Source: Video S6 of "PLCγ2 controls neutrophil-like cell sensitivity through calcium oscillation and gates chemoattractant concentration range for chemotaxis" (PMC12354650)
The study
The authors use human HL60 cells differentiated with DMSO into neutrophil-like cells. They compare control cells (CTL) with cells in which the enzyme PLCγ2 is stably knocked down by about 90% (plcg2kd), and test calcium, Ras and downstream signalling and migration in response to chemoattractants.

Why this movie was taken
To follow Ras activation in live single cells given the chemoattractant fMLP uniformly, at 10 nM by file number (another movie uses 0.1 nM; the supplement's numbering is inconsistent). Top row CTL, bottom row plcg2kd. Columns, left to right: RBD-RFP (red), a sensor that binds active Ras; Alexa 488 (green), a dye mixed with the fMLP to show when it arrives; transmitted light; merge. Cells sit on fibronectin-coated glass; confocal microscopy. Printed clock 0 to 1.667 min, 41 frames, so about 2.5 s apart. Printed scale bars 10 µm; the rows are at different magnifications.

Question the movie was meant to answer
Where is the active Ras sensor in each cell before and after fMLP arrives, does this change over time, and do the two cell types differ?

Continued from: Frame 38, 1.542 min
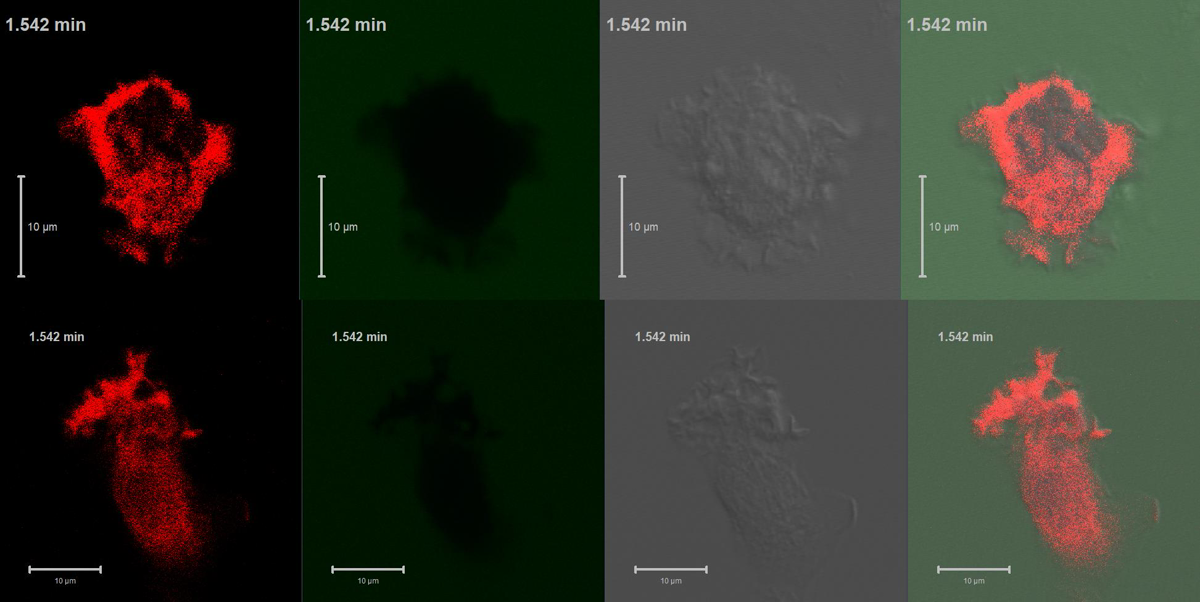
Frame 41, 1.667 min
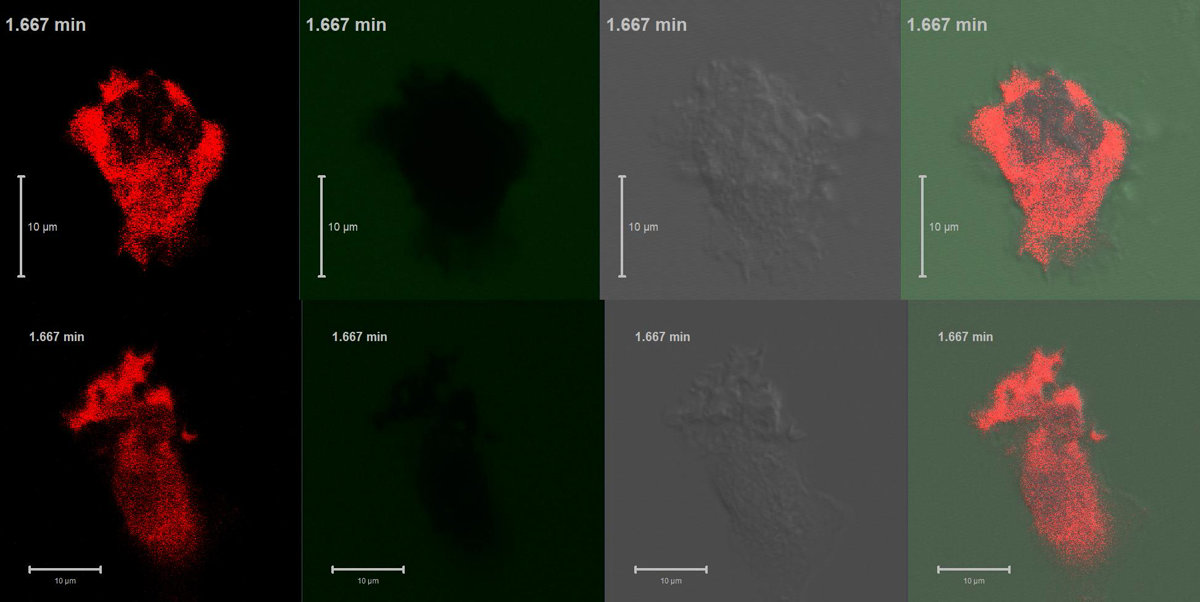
The control cell still holds active Ras at several separate sites about 1.6 min after fMLP arrived, so its response has been rearranged rather than switched off. Its two side lobes stay RBD-rich, while the rim over the top breaks into patches, with a small bump separating from one side lobe. The lower patches merge into a tapering, RBD-filled extension within the new lamella, supporting the view that they were ruffles of this cell. The brief loss of signal throughout the cell at 1.583 min, which dims the dye as well, recovers in the next frame, so it is probably optical, not Ras inactivation.

The plcg2kd cell keeps its single front. The dye-filled gap between front lobes opens to the outside, indicating a cleft between ruffles, and a small side projection loses its visible link to the body. The smaller dye spot within the front remains enclosed about 40 s after it appeared, so it is a stable pocket or vesicle rather than a passing cleft. Body and rear remain diffuse and rimless.

PLCγ2 loss therefore did not prevent Ras activation or its sustained activity at protrusions here. Whether it changes amplitude, duration or polarity needs quantification across many cells, because saturation, focus and starting shape differ.

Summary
Neutrophils detect fMLP through FPR1. In earlier work, Gi βγ then drove Ras-GTP formation at the membrane, supporting PI3K and actin protrusion until GAPs ended it. Before stimulation (0.000 min), the control cell held RBD through its body without a clear rim, while the plcg2kd cell was already elongated, with extra sensor at one corner and its opposite end. fMLP arrived at 0.042-0.083 min, with no redistribution yet. RBD then left the interior and gathered around nearly the whole edge: within about 5-8 s in the plcg2kd cell, and by 0.208 min in the control, whose onset was hidden by a scan disruption.

The control rim was sharpest at about 0.417 min and then broke up, and active Ras occupied changing protrusions, ending at several separate sites that included a new lamella. Focus drift exaggerated some of these changes. The plcg2kd rim weakened over a similar period, from about 0.333 min; RBD was concentrated in branched ruffles at one end by 0.708 min and kept that front to 1.667 min, while body and rear showed diffuse sensor. Local Ras-PI3K-actin feedback probably sustained the fronts. A comparable sequence is known in Dictyostelium: uniform cAMP activates Ras around the whole edge, then again at actin-dependent protrusions (PMC9630474).

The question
The movie answers this partly. It clearly shows active Ras recruitment around the periphery of both cells after fMLP (0.000 versus 0.292 min), followed by confinement to protrusions (0.708-1.667 min). Active sites persist in both cells to the end, so neither response fully switches off. The cells differ in final pattern: the plcg2kd cell settles on one ruffled front, whereas the control becomes patchy and multifocal. The plcg2kd rim does not clearly last longer; its coverage of the edge falls from a little over half at 0.333 min to about 40% at 0.500 min. The control's interior loses a larger fraction of its sensor, but saturation, refocusing and the nucleus affect that value. Whether PLCγ2 loss changes the strength or duration of Ras activation is not settled. There is one cell per condition, and control focus drift, starting shape and folded membrane also interfere.

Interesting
1. The plcg2kd front forms at the end that was broad, with an RBD-rich corner, before fMLP (0.000, 0.708 min). Existing polarity may bias the response to a uniform stimulus. Confidence is moderate for this cell and low as a rule. Test: compare front position before and after fMLP in many cells, with and without latrunculin.

2. The plcg2kd ruffles curl into an RBD-lined ring (1.333 min) that later opens, while a separate dye-filled spot about 1.3 µm wide stays enclosed in the front from about 0.958 min to the end. The spot may be fluid taken up by a closing ruffle, or an invagination open outside the section. Curled ruffles also appear in plcg2kd cells in other movies of this study, in one before stimulation, so they need not follow from prolonged Ras activity. Confidence in ring and spot is high, in uptake low to moderate, and in a PLCγ2 cause low. Test: fast 3D imaging with a membrane marker, dextran uptake with washout, and PLCγ2 rescue.

3. The control's active sites appear, fade and return elsewhere, including a finger at 1.000-1.125 min. This could reflect an excitable Ras network. Confidence is low to moderate because focus shifted. Test: TIRF imaging of RBD normalized to a membrane marker, with Ras GAP depletion or PI3K inhibition.

